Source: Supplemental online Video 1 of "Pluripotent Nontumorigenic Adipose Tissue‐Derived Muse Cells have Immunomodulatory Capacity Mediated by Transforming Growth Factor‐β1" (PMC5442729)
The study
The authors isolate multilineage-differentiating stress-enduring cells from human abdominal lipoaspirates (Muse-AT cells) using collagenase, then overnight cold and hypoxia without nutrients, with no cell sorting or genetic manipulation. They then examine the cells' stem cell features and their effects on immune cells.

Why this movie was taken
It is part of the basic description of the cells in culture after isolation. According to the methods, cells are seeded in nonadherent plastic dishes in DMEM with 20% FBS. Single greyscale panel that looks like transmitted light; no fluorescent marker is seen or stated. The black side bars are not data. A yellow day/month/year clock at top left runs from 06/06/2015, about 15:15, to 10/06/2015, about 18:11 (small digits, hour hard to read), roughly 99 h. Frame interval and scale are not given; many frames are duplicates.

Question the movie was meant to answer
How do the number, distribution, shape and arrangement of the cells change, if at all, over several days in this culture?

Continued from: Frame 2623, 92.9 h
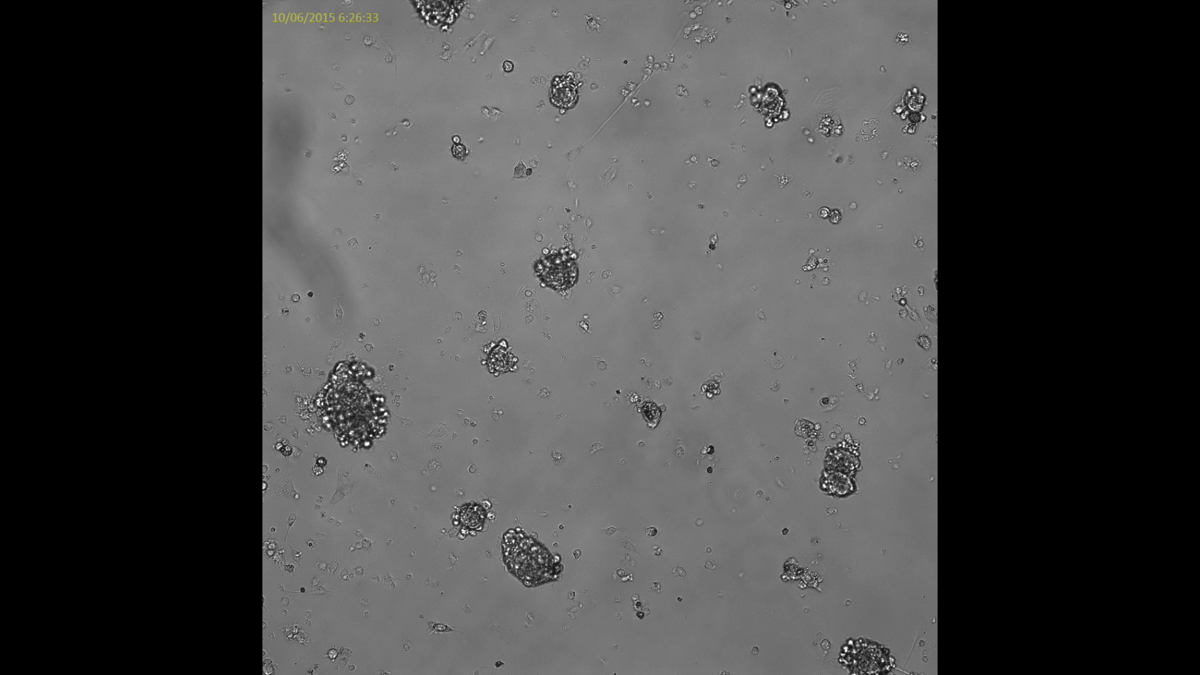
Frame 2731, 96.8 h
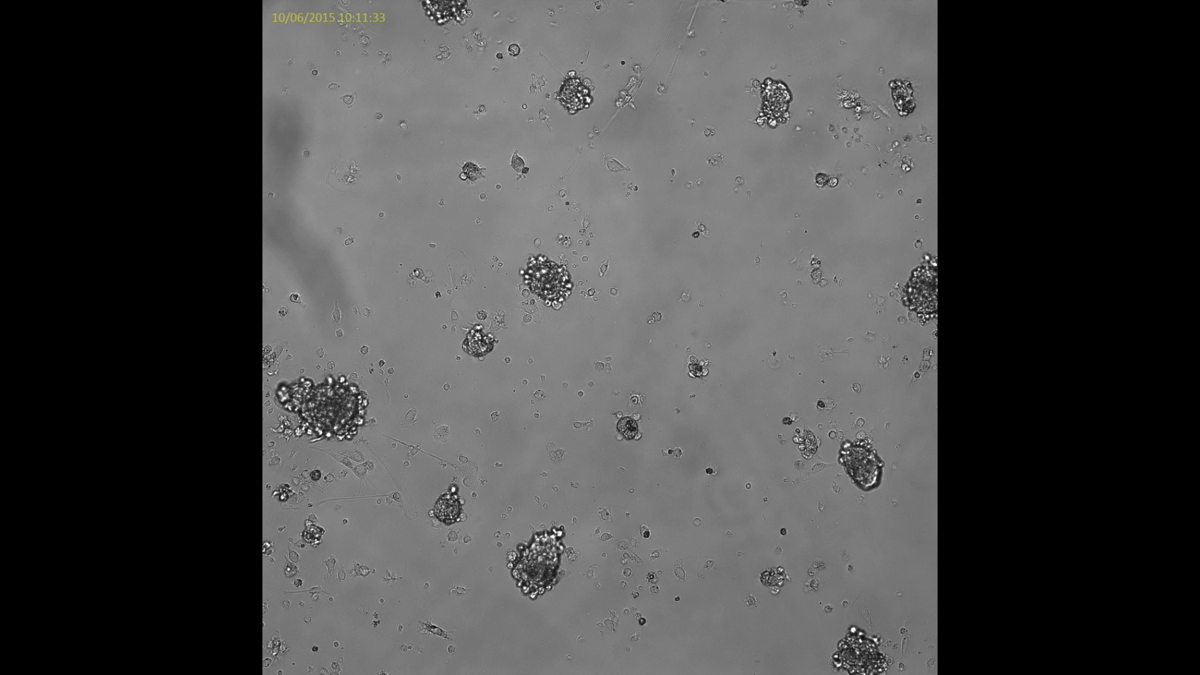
The attached stromal cells now give the best evidence of pulling so far. A thin process joins an attached cell to the smaller central cluster from about 87.4 h on the clock. The cluster first moves away and the process pays out, more than doubling to about 1.4 cluster widths by 89 h, while the attached cell stays put. Then, between 89.9 and 90.2 h, the cluster jumps back about 1.4 of its own widths to that cell, roughly twenty times the usual cluster speed, and the link is gone. A stretched tether recoiling under tension fits this far better than drift, though the contraction itself is not resolved.

The largest aggregate swings its lobe from top to side without shedding it, mostly after 89.2 h, and ends with a rounder body. Long spindle cells become clear beneath and beside it by 90.9 h, so uneven traction may be turning it.

The opposite aggregate loses its waist and is a smooth oval by 90.9 h, without a visible merger. The lower aggregate instead turns ragged with bulging surface cells, so the tighter surface I inferred at 87.2 h was temporary. Its small neighbour stays separate. Another aggregate enters from the field edge, adding to the view without any local growth. I see no further division.

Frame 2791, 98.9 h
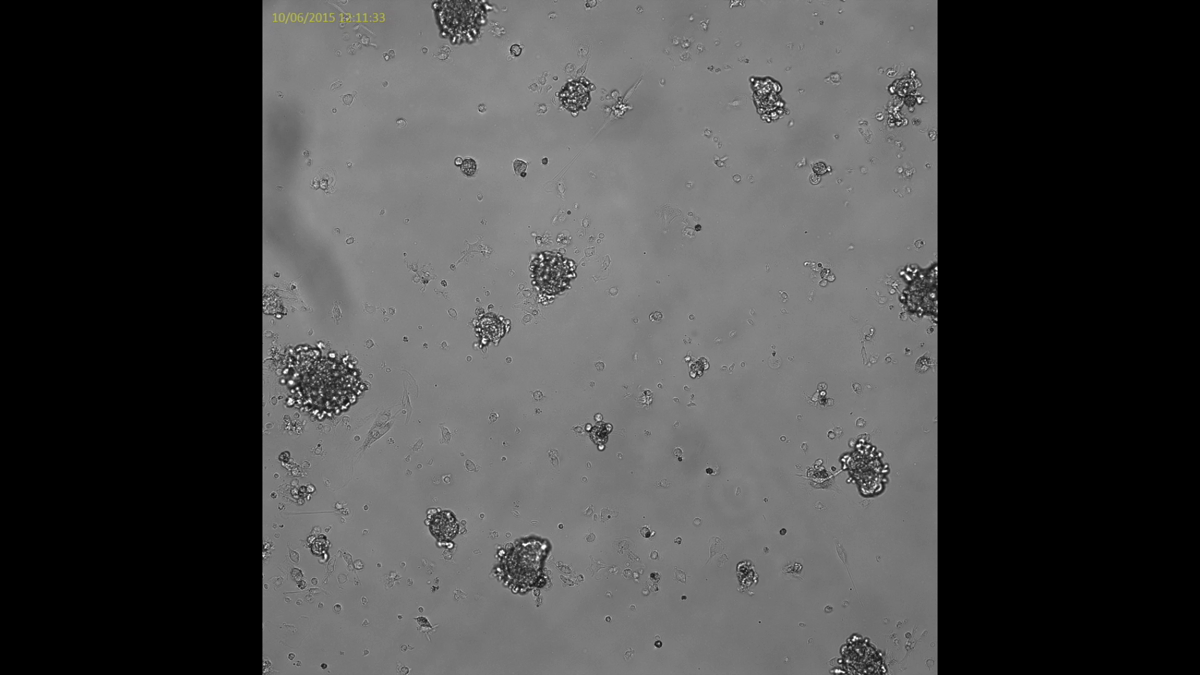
The cells of the largest aggregate finish the slow remodelling that followed its fusion. Its side lobe is still distinct at 91.9 h on the clock, then is drawn in to leave an almost round body by 92.7-92.9 h. Loose cells still stud its surface, so adhesion and contraction have rounded it without sealing it. Beneath it, spread stromal cells reshape until one broad spindle stands out by 92.7 h.

A nearby stromal cell with a long process meets a smaller cluster at about 91.7-91.9 h, then separates by 92.2 h. The cluster briefly points a tail toward that cell before the tail shortens, consistent with brief adhesion yielding under tension.

Cohesion fails again in the uppermost side cluster, which splits into ragged groups from about 91.7 h. The opposite aggregate, a smooth oval at 90.9 h, also turns ragged as a process links it to a pale spread group by 92.9 h, so that smoothness was temporary. After four days the cells form a few large but dynamic aggregates, with many singles remaining. I see no further division.

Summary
Times follow the on-screen clock, which advances 15 min per image and ends at 12:11 on 10 June, so the movie spans about 93 h; the note labels run roughly 6% late.

Human fat-derived cells begin as hundreds of small, round, dispersed cells with a few larger ones. Loose clusters form by about 8-11 h, and from about 14 h they grow mainly by fusing with one another. Some stromal-like cells grip the dish clearly from about 30 h, extending and withdrawing long processes. Cell-cell adhesion and contraction probably round the fused masses, while traction from attached cells moves, stretches or separates them. Clusters share no consistent heading, which argues against strong common flow. Early contacts often fail. One three-part mass rounds within about 1 h (53-54 h), whereas a central pair takes about 4 h. One isolated cell rounds up at 65 h and almost certainly divides at 73 h. The largest aggregate merges with an anchored group near 78.5 h, deforms repeatedly and is nearly round by 92.5 h. Its surface cells remain distinct, and other clusters still loosen and regather at the end.

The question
The movie answers this partly. It shows distribution and arrangement clearly: dispersed cells at 0 h become several clusters with cleared ground by 49.8 h (labelled 53.0 h), then large, dense aggregates among spindle cells and singles by 63.8 and 76.7 h (labelled 67.8 and 81.7 h). At 92.9 h (labelled 98.9 h) the aggregates remain lumpy and mobile. Objects outside clusters, cells and debris together, fall from about 960 to about 340. The area covered by clusters falls by about a third after 13.5 h as they compact, so it shows no net growth. Total cell number is not answered: cells overlap inside clusters, cross the field edges, may die and change focus. Fusion explains most cluster growth. I find one convincing division, in an isolated cell; divisions inside clusters would be hidden. Without a marker, the movie cannot show which cells are Muse-AT cells. Earlier work reported Muse-AT cells forming clusters in both suspended and adherent culture by day 3 [PMC3673968], so clusters alone do not separate growth from aggregation.

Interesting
1. Some cells grip "nonadherent" plastic and hold clusters. A process from an attached cell to a cluster stretches to more than twice its length over 87.4-89 h, then the cluster jumps back to that cell within 15 min at 90 h. Stromal traction could drive assembly. I am confident of attachment and fairly confident of tension. Test with faster imaging, beads to report flow, a myosin II inhibitor and a fully nonadhesive coating.

2. Aggregates fuse and round yet still break apart. Weak adhesion may let cells rearrange without sealing into spheroids. I am confident of the reversibility, but not of its cause. Test with cadherin staining or blocking, DNase to remove sticky DNA, and labelled nuclei. Two-colour mixed populations would separate fusion from clonal growth.

3. One isolated cell stays round for about 8 h, then splits into two equal cells of about 0.8 its diameter, while many small round cells stay single. Dividing after such a delay could mean mitosis slowed by stress or poor grip, or division long after detachment. The singles may be dying cells, residual blood cells or a less adhesive subset. I am confident of the split, but not of the delay's cause or any cell's identity. Test with a live chromatin dye, viability dyes, CD45, SSEA-3 and stromal markers, then track each class.

